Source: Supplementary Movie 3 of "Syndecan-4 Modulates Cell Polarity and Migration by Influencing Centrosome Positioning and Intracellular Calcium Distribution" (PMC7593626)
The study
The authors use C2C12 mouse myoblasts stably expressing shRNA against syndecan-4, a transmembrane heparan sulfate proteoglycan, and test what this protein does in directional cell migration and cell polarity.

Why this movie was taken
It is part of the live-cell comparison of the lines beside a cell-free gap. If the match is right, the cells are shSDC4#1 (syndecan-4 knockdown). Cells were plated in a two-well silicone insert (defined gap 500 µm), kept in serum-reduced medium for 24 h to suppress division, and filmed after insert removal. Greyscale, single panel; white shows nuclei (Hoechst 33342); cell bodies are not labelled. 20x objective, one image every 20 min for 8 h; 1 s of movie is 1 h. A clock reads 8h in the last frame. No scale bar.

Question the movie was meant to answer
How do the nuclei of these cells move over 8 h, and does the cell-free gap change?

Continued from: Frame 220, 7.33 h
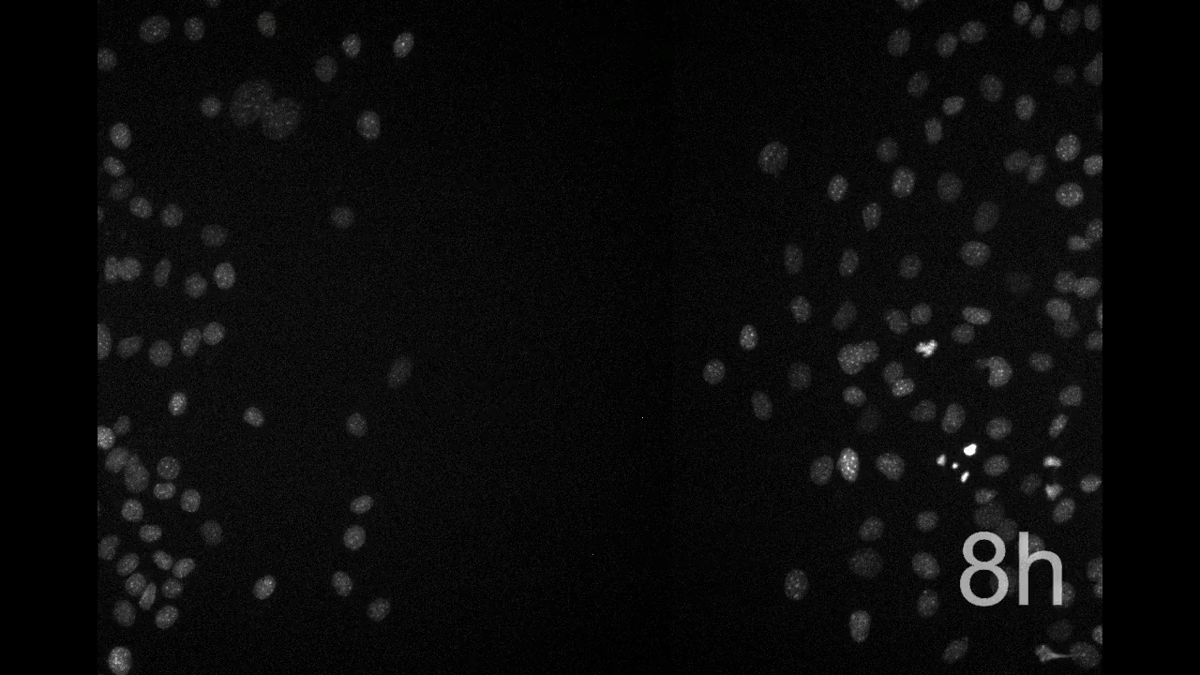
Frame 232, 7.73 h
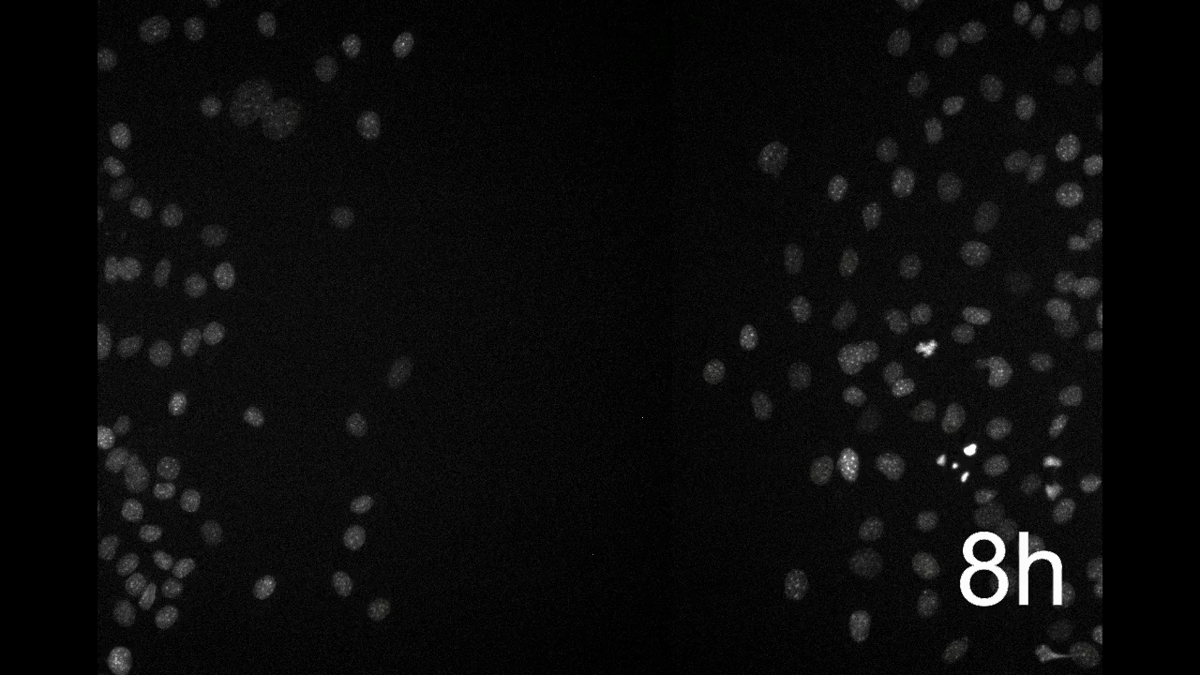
The myoblasts give no new information here: both leaders, the slender nucleus, the followers and all the mitotic figures stay as they were while the clock remains at 8h. One exposure is being held, so neither stalling nor an effect of syndecan-4 loss can be inferred.

The held image strengthens the reading of the division beside the dense body. Its two masses are matched in size and Hoechst content and only slightly smaller than the paired daughter masses deeper in the sheet; apoptotic fragments would more often be unequal. The speck between them may be lagging chromatin or debris from the dense body. The compact, irregular chromatin nearer the front still fits prometaphase or early metaphase.

At this point the gap is narrowed but open, with no nuclei bridging it. These myoblasts can migrate and some still divide, but their advance is intermittent and poorly aligned. Whether depleted syndecan-4, perhaps through poorly confined Rac1, is responsible requires the control lines.

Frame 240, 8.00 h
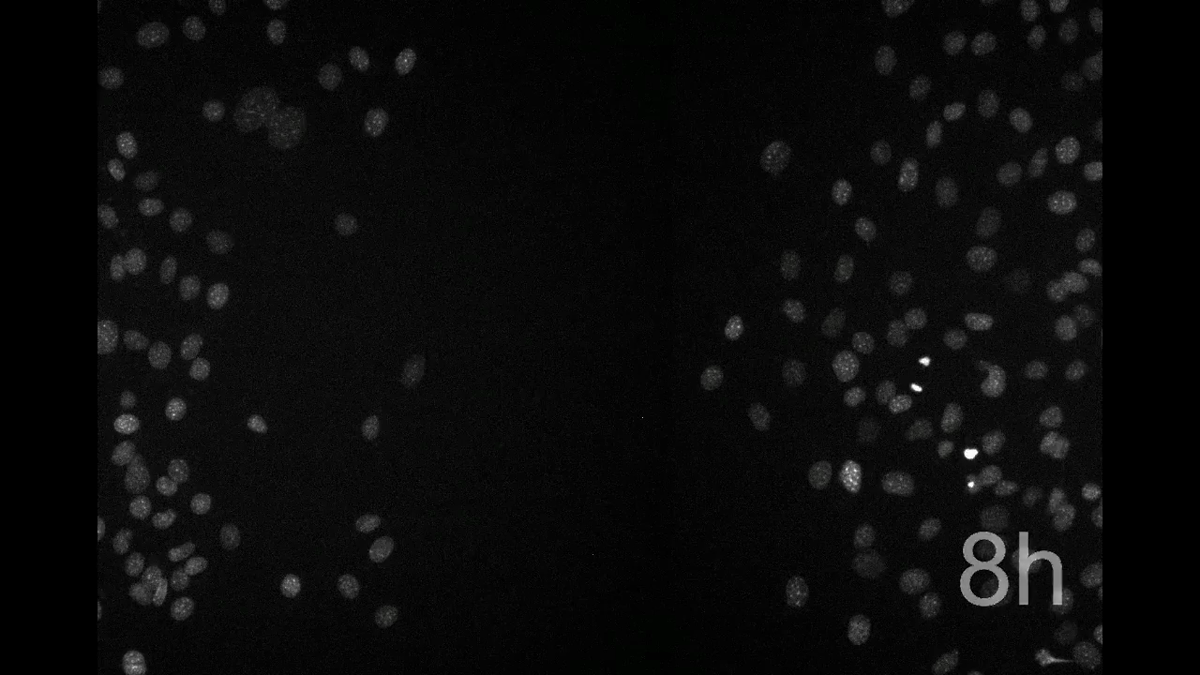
The two myoblast fronts are still closing the gap in a further new exposure. The space between the leaders shrinks by about two-thirds of a nuclear width, mostly from the ragged side: its slender nucleus gains over half a width, and two others more than one. On the straighter front one edge nucleus gains about three-quarters, but the leader barely moves; a small shared shift slightly favours the ragged side. Advance remains intermittent and uneven, and the gap stays open; syndecan-4's role needs the controls.

The irregular chromatin nearer the straighter front has become two compact masses about a nuclear length apart, confirming mitosis, now anaphase or telophase, with separation largely along the border. The deeper bright pair has dimmed, probably as daughters decondense among similar neighbours. Beside the dense body, a small granular nucleus and a faint patch replace the two paired masses, as expected of daughters decondensing; a bright speck beside the patch could be chromatin left out of the nucleus or dead debris. The dense body persists, as expected of pyknosis.

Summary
C2C12 myoblasts enter empty substrate as individually crawling cells: actin-driven protrusions, unseen here, anchor through integrins, and actomyosin moves the nucleus along behind. At 0.00 h the fronts face each other with no nuclei between them. By 2.14 h both are advancing, led by one cell of the denser, straighter front and a slender nucleus of the ragged one. Progress is intermittent: the ragged front catches up by 3.45 h, stalls at 4.32 h and resumes at 4.75 h, while edge cells slide sideways and some followers retreat. Static intervals are repeated exposures, so they say nothing about stalling; only 19 distinct images fill the film, one per 0.43 h of its clock, so at 20 min each they would span nearer 6 h, and rates are uncertain.

Serum reduction does not stop division. Cells complete mitosis near 0.87 h, metaphase plates at 3.88, 5.62 and 6.90 h resolve into separating chromatin masses, and others divide by 8.00 h, mostly in the straighter sheet and often along the border. One small, dense body persists from about 0.44 h, probably pyknotic. At 8.00 h the gap is narrowed but open. In C2C12 cells, syndecan-4 knockdown lowers random motility and directional persistence and abolishes the polarized distribution of the Rac1 activator Tiam1 [PMC7037462]; that mechanism is not tested here.

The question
Largely answered. The nuclei move throughout, in bursts and in varied directions, with a net bias into the gap. Between 0.00 and 8.00 h the distance between the foremost nuclei falls by nearly half (48%), passing through intermediate values at 2.14, 3.88 and 6.03 h. Averaged along the border, narrowing is about 29%; one stretch of the ragged front retreats. More seems to come from the straighter front, but occasional whole-field shifts blur that split. No nuclei bridge the gap.

The companion films suggest slower closure after knockdown: scrambled cells cut the nucleus-free span by about 75% and parental nuclei reach across the gap, whereas the second shRNA line, like this one, leaves it open (about 34%). These are single fields, with the timing doubt above, and step directions did not cleanly separate the lines, so slow and poorly directed movement cannot be told apart. Unlabelled protrusions may reach farther than nuclei.

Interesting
1. Two large, faint nuclei in the ragged sheet stay together for 8 h while turning about a quarter-turn around each other and shifting gapward (0.00, 2.14, 3.88, 6.03, 8.00 h). They probably share one binucleate, perhaps polyploid cell, from failed cytokinesis or fusion; moderately sure. In other cells syndecan-4 depletion delays abscission and modestly raises binucleation [PMC7176721]. Membrane label, DNA content, myogenin staining and counts in all lines would test this.

2. The daughters of one early division in the straighter sheet (0.44 h) become teardrops with thin Hoechst-positive tails pointing at each other (3.45, 3.88, 4.75 h); one keeps its tail to 8.00 h. This is probably a chromatin bridge that thinned or broke as they separated; fairly sure of the shape, less of an intact link. Lamin, BAF and midbody staining, and frequencies across lines, would tell whether syndecan-4 loss or Hoechst illumination matters.

3. A hooked, tailed nucleus in the straighter sheet persists from 0.00 to 8.00 h while moving gapward and swinging its tail around. It could reflect a lamina defect or cytoskeletal bending. I am fairly sure of its shape and identity, which makes chance overlap unlikely. Confocal stacks with lamin A/C staining, and counts across lines, would tell.

